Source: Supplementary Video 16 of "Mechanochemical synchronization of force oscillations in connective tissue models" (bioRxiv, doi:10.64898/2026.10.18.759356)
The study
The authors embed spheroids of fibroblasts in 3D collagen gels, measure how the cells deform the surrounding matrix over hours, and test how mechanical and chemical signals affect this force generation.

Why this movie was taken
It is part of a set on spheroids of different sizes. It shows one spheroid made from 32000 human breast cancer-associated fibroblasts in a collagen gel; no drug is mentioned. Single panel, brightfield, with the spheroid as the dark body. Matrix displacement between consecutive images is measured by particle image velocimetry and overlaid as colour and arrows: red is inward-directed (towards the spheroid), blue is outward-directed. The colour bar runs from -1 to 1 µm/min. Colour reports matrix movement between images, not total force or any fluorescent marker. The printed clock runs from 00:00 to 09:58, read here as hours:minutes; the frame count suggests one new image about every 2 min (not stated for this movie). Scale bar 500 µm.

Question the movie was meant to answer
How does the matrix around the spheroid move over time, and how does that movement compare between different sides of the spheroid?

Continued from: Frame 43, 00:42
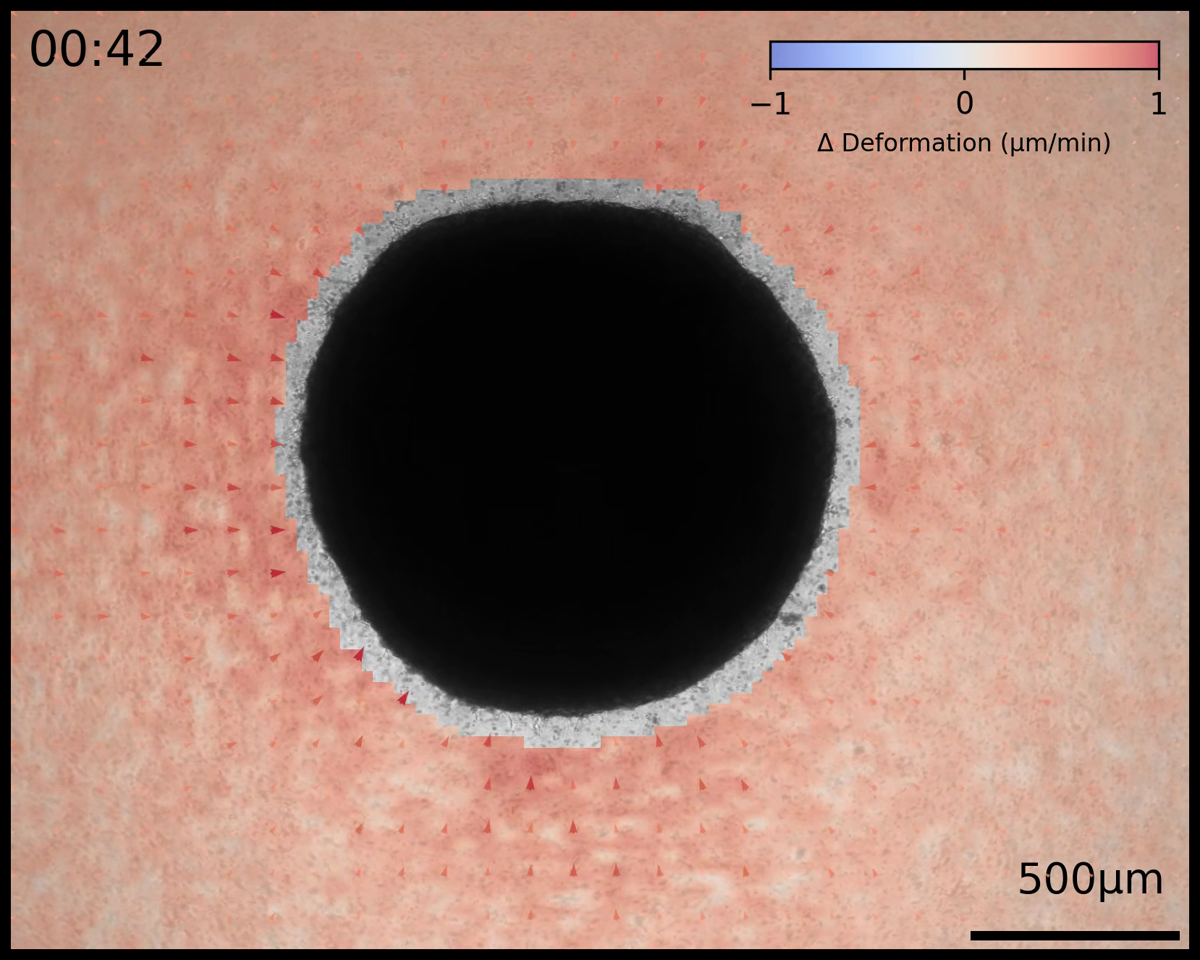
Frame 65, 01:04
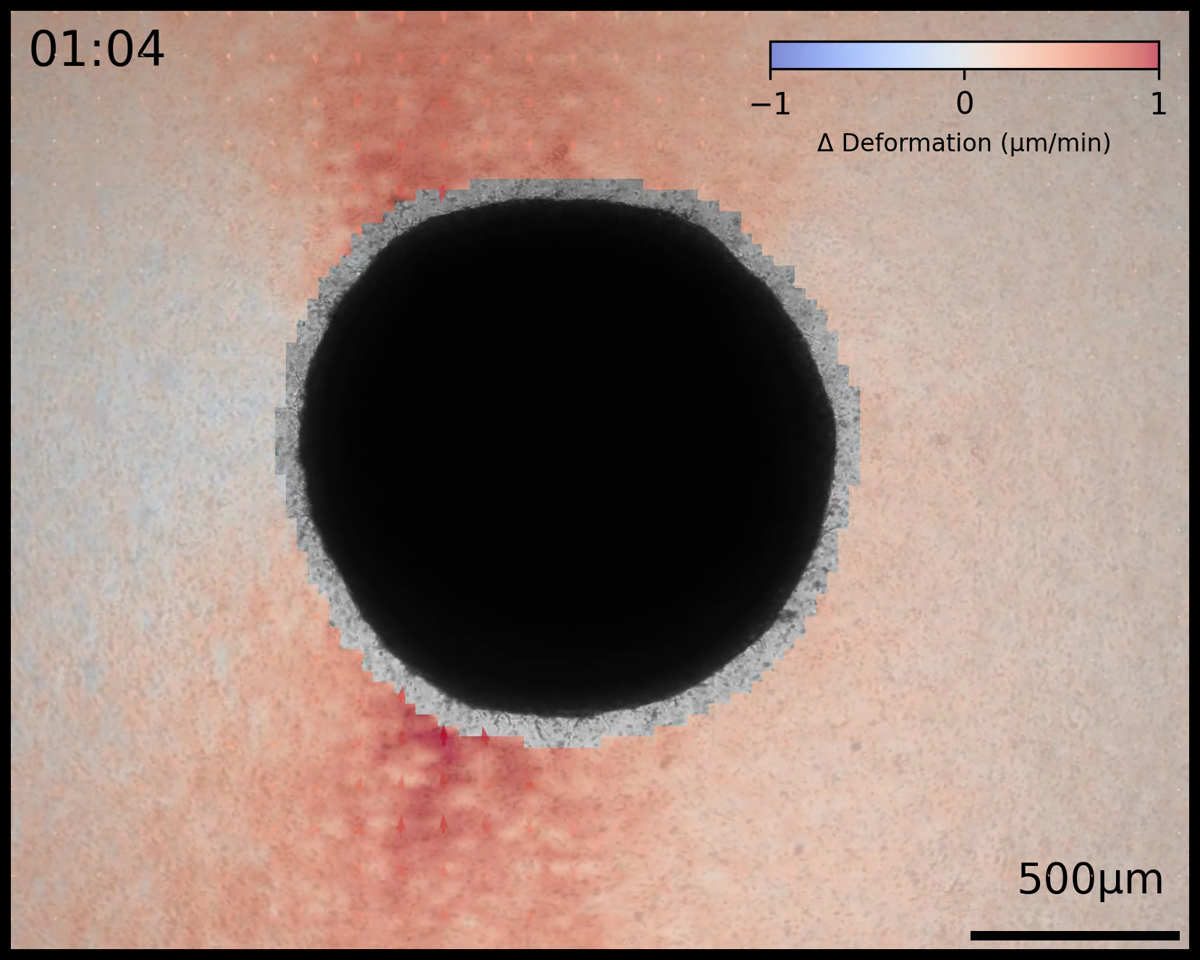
The fibroblasts keep a fairly shared pull on the collagen for about twenty minutes, then a second contraction wave starts. Through 01:00 matrix moves inward from all sides, slowing from about 0.5 to 0.3-0.4 µm/min, and no group of rim cells holds a lasting lead.

At 01:03 inflow strengthens at the upper left, and by 01:04 it has divided into two zones, one at the upper rim and one at the lower-left rim approaching 1 µm/min. Between them the left flank is nearly still, with faint outward movement. This is the arrangement of 00:22-00:24: a starting flank that has just relaxed, with a contracting zone on each side of it. Inflow from opposite poles cannot be drift alone.

The steadier regime I suggested at 00:42 was therefore an interval between waves, which began about 40 minutes apart. The spheroid outline and fairly smooth rim show no clear change, so these cells are still moving matrix without resolvable invasion.

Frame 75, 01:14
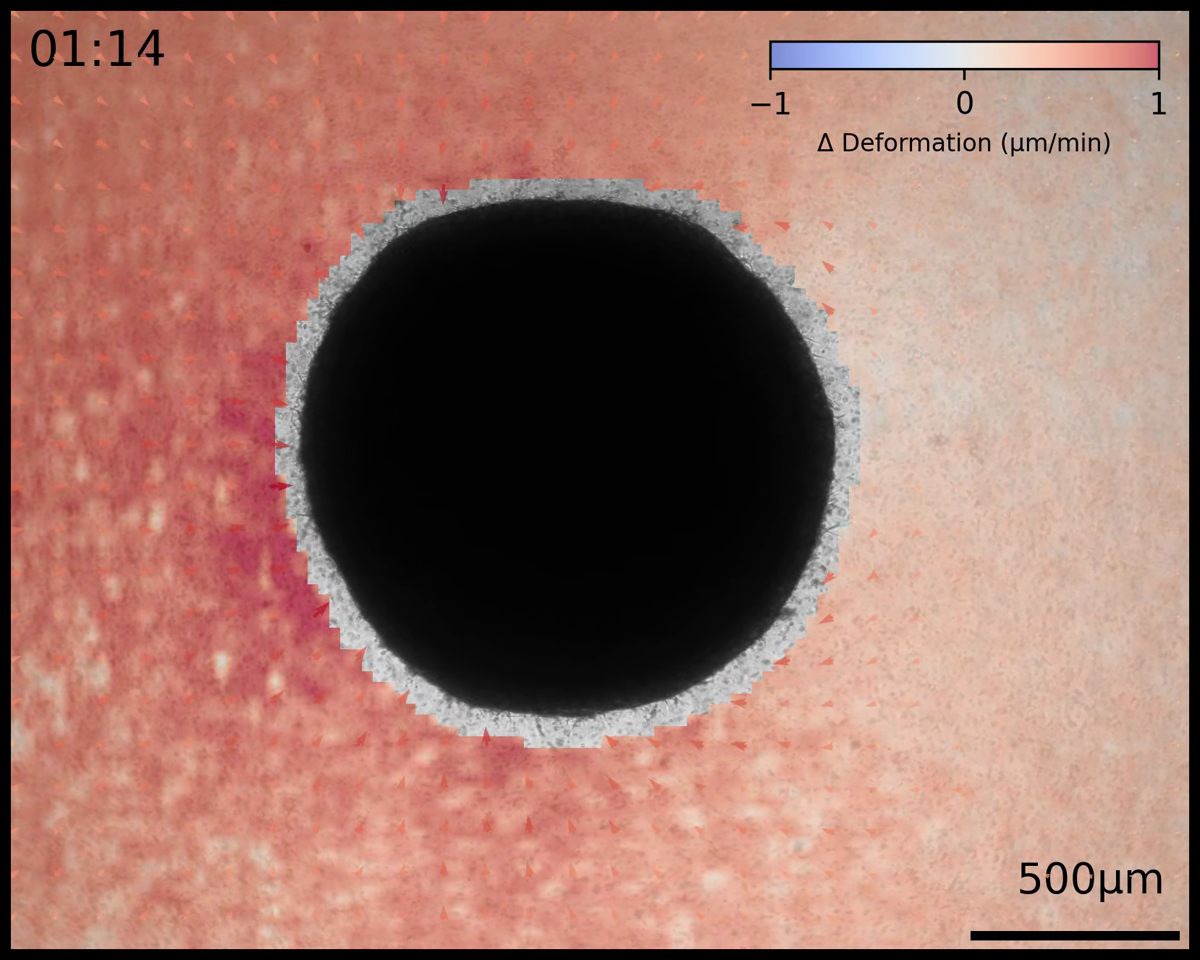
The second contraction wave sweeps around both sides of the spheroid and closes on the far flank. From 01:04 the two zones of fast inflow travel from the left over the upper and lower sides, meeting on the right flank by 01:10-01:12. Collagen slides rightward along the rim at their trailing edges, and the gel just behind goes nearly still or faintly outward. Half the perimeter, about 1.9 mm, is covered in roughly 8 minutes, near 0.25 mm per minute.

This is too fast for cell migration, and both arms run at similar speed from one start, as expected if contraction is relayed between neighbouring rim cells. Stretch from a contracting neighbour could be the trigger, as in models of excitable tissue (PMC12395394); the mechanism is not visible here.

Inflow resumes on the left by 01:09-01:10 and reaches about 1 µm/min beside the left rim by 01:14, while the right, relaxing last, is slowest at 01:13. A similar surge followed the first wave, so strong re-contraction seems to be part of each cycle. The spheroid outline stays unchanged.

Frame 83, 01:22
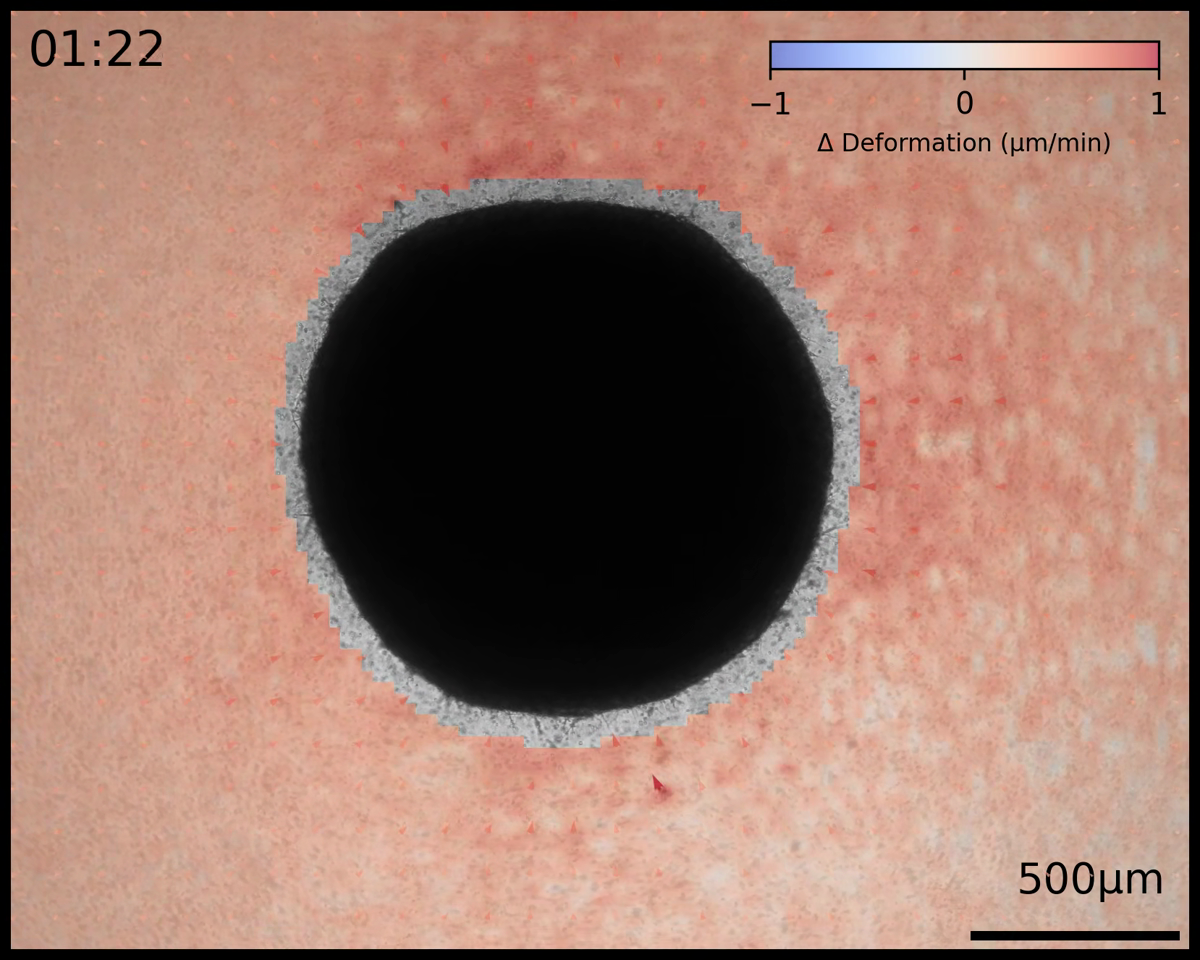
The fibroblasts return to a more evenly shared pull as the left-flank surge runs down. Collagen there still moves at about 1 µm/min beside the rim at 01:15, then the fast zone shrinks toward the lower-left rim by 01:17-01:18. Matrix converges fairly evenly by 01:21. By 01:22 the left has slowed to about 0.5 µm/min, while the upper and right flanks lead modestly.

The left does not recoil outward, so its cells probably kept their grip, and small minute-to-minute swaps between sides could include slight gel drift.

The order, a wave, strong re-contraction where it began, then evening out, repeats that of 00:21-00:42. An outside jolt would have to recur at the right moment, and spheroids of other sizes shown on the same clock in a companion movie pulse at different times, so the rhythm probably belongs to this spheroid's cells. Since 00:01 collagen near the rim has moved inward 34-42 µm in every direction, a fairly even pull once the waves are averaged out. The spheroid outline shows no clear change, although a few fine dark lines now stand out from the rim.

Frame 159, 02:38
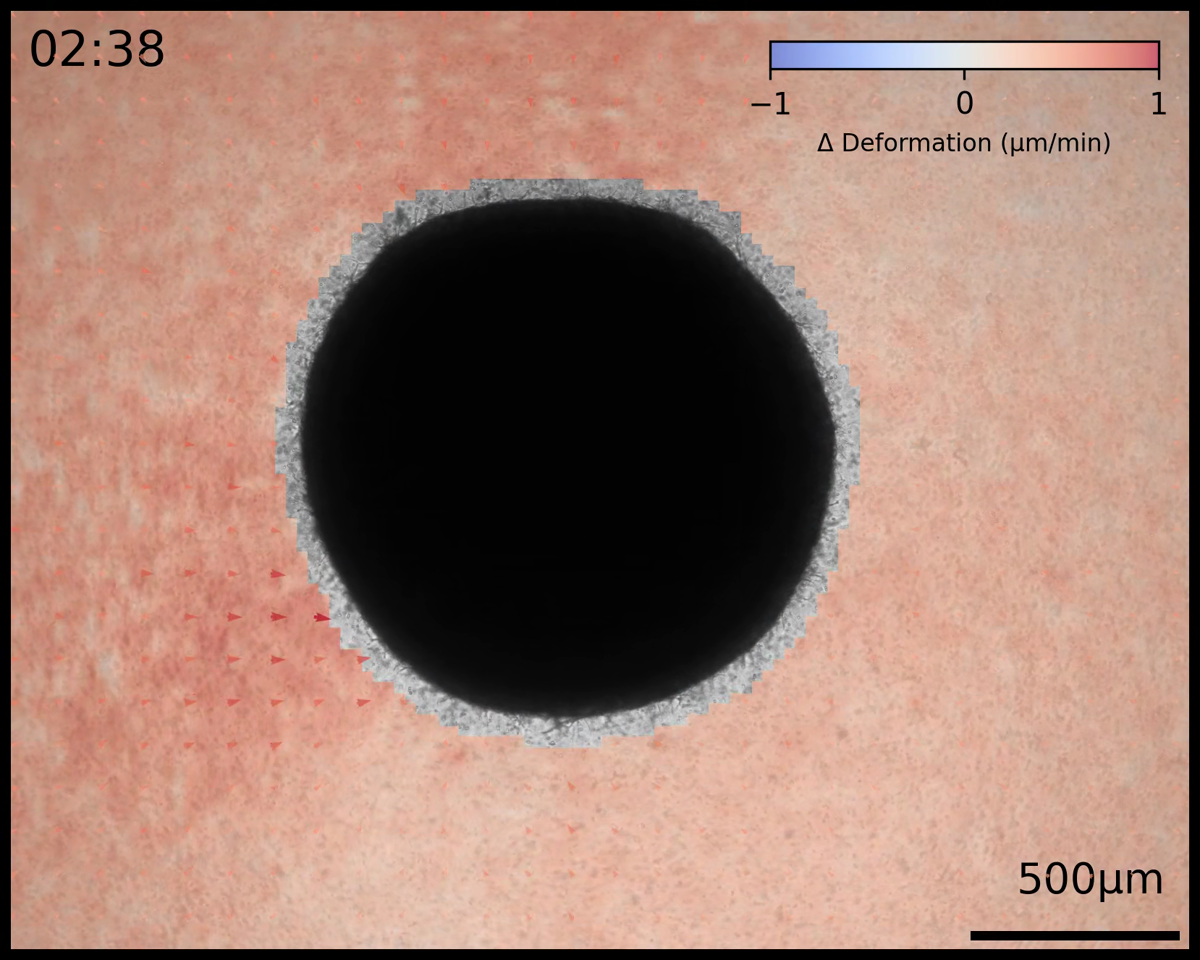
The fibroblasts go through two more contraction waves, and behind each the collagen now clearly moves outward. The third wave starts at the lower right at about 01:39. After a brief outflow on the right, its main front runs the long way round, by the lower pole (01:41) and left flank (01:47) to the upper right (01:51), taking about 11 minutes. Waves therefore need not start on one flank or run equally in both directions.

Strong inflow on every side follows, near 0.5-0.6 µm/min at 02:00, and then runs down to 0.1-0.25 everywhere by 02:13. That shared swing cannot be sideways drift. The fourth wave leaves the lower left at about 02:19, and its two arms meet at the upper pole and upper right by 02:25-02:27, with collagen there sliding rightward. Gel behind it moves outward at up to about half a µm/min. Relaxation has thus become a reversal rather than a mere slowing, probably because stretched collagen recoils when rim cells ease their pull.

Starts lie about 35-40 minutes apart. By 02:38 inflow again leads at the left and lower-left rim, at about 0.6 µm/min. Fine dark lines beside the rim are more numerous, but no invading strands are resolved.

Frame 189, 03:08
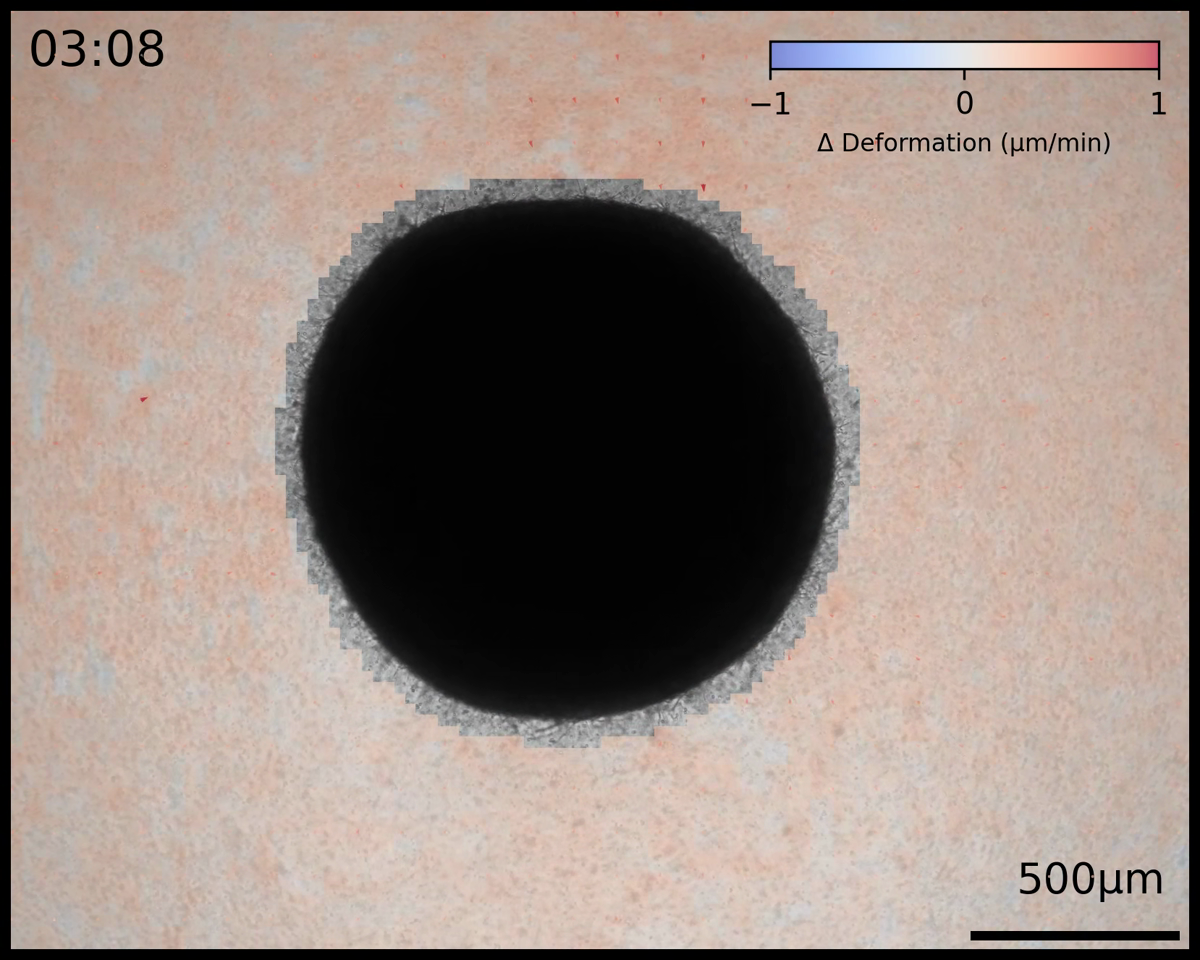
The fibroblasts send a fifth contraction wave around the rim and then settle to a slow, even pull. It starts at the lower left at about 02:39. At 02:43 the upper gel is drawn in while gel beyond the left flank, already relaxed, moves outward; by 02:48 the wave has closed on the upper right, which moves outward in turn while the lower and lower-left gel is pulled in again. What looks like a back-and-forth shift at single moments is one front passing, with collagen along the right rim sliding toward the sector that is contracting.

The start came only about 20 minutes after the fourth, so the interval is not fixed. Both began on the lower-left side and closed toward the upper right, which suggests the same rim region triggered twice.

Inflow of about 0.5 µm/min follows on every side at 02:53, fastest above, then fades to 0.1-0.25 by 03:08. Slow matrix movement need not mean weak traction: load may be near balance with strained collagen. The rim shows no invading strands.

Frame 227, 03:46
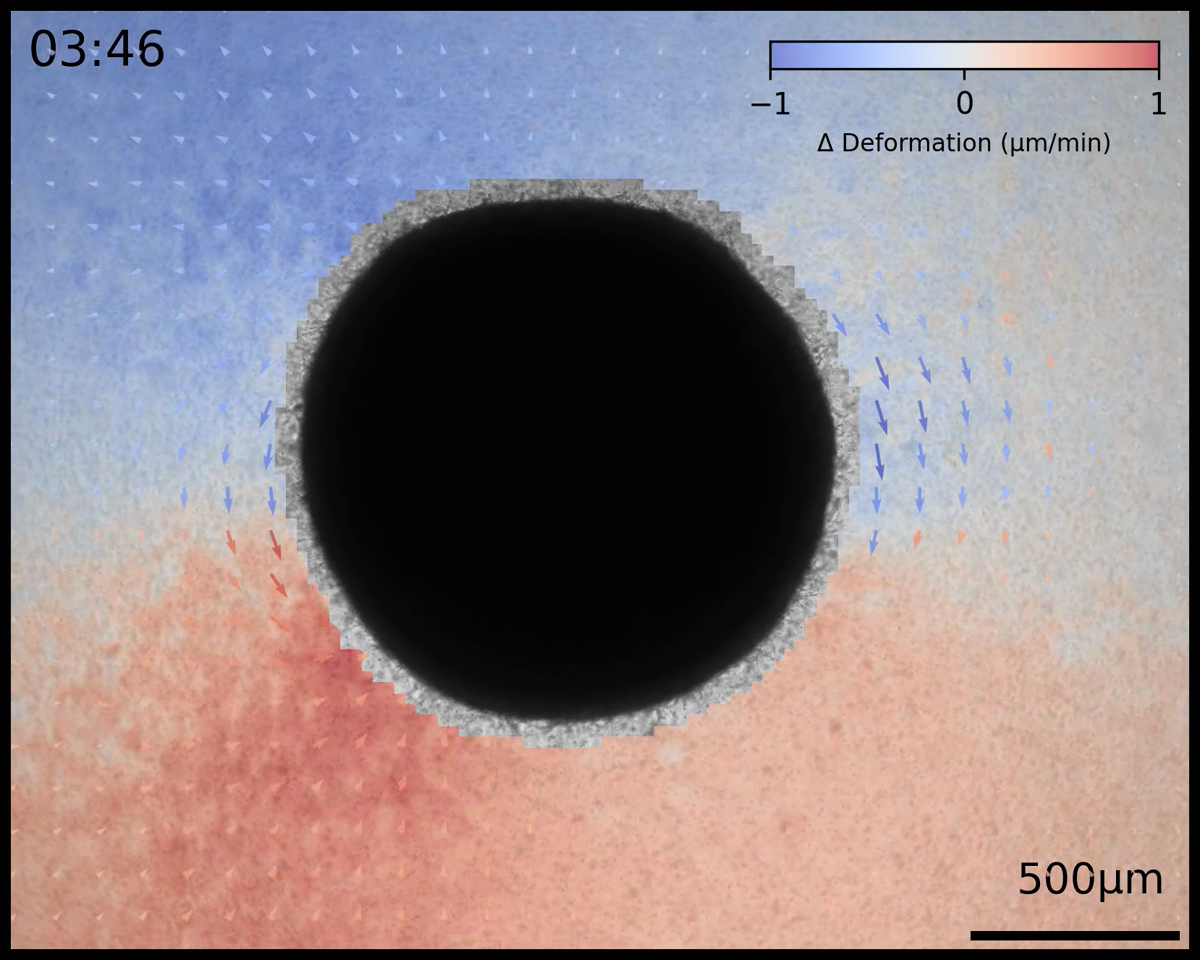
The fibroblasts fire two more waves, and the second is in full passage at 03:46. Inflow is faint at 03:14. At about 03:17 a wave starts on the left and upper left, runs down through the lower pole by 03:19-03:20 at up to about 1 µm/min, and closes at the lower right by 03:23, leaving outward motion behind it. By 03:27 collagen moves inward on every flank, fastest at the upper left and upper pole, then slows through 03:40.

At 03:43-03:44 the upper left contracts again. By 03:46 the gel there moves outward at over half a µm/min while the lower-left gel converges at nearly 1 µm/min, and collagen beside both lateral rims slides toward the lower pole. Two arms heading for that pole explain all of this, including the sliding, which uniform drift cannot.

The outward gel beyond the upper left is probably elastic recoil as those cells relax; they need not have let go. Intervals between starts are again unequal, about 38 and then 27 minutes. Fine lines crowd the rim, but no invading strands are resolved.

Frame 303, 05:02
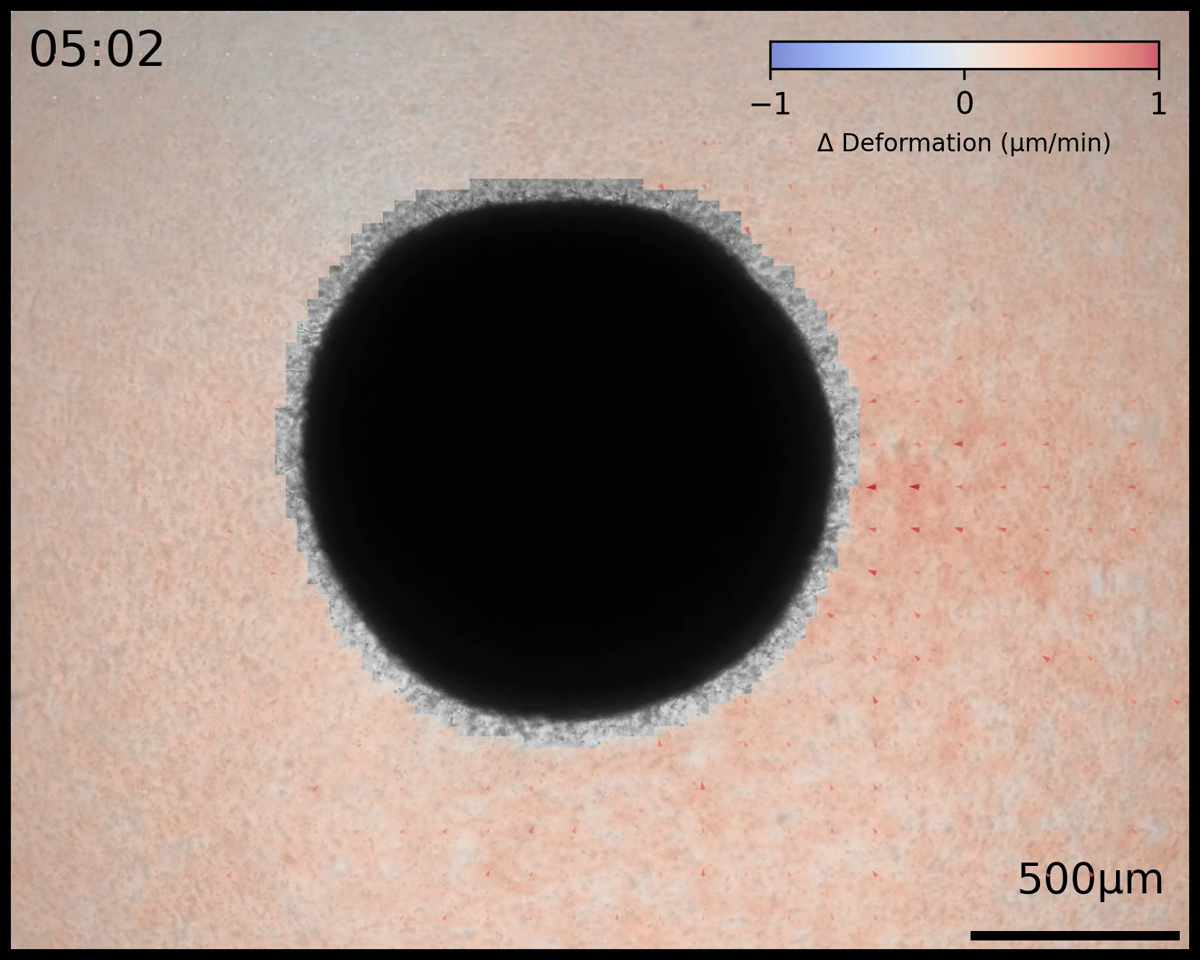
The fibroblasts now pulse about every 17-20 minutes, and each wave runs from the upper pole to the lower. The wave seen at 03:46 closes at the lower pole at 03:47, with inflow at about 1 µm/min, and by 03:50 that gel has reversed outward. Further waves start near the upper pole at about 04:02, 04:20, 04:38 and 04:50. Those from 04:02 to 04:38 meet below within 4-6 minutes, near 0.4 mm per minute; the last is slower and weaker. At 04:24, for example, collagen converges on the lower pole at about 0.8 µm/min, sliding toward it along both lower flanks, while gel elsewhere is still or moves outward.

Between waves inflow is shared (03:59) or led by the upper and upper-left flanks (04:37, 04:49), which relax and recover first. The repeated start suggests a favoured group of rim cells, although earlier waves began elsewhere.

The more frequent pulses may reflect strained, stiffer collagen: in cultured myofibroblasts, calcium oscillations, which track contraction, become more frequent on stiffer substrates (PMC3653915). Nothing here reports calcium or stiffness.

By 05:02 inflow is modest, slightly faster on the right and weak at the upper left. The rim shows no resolvable invasion.

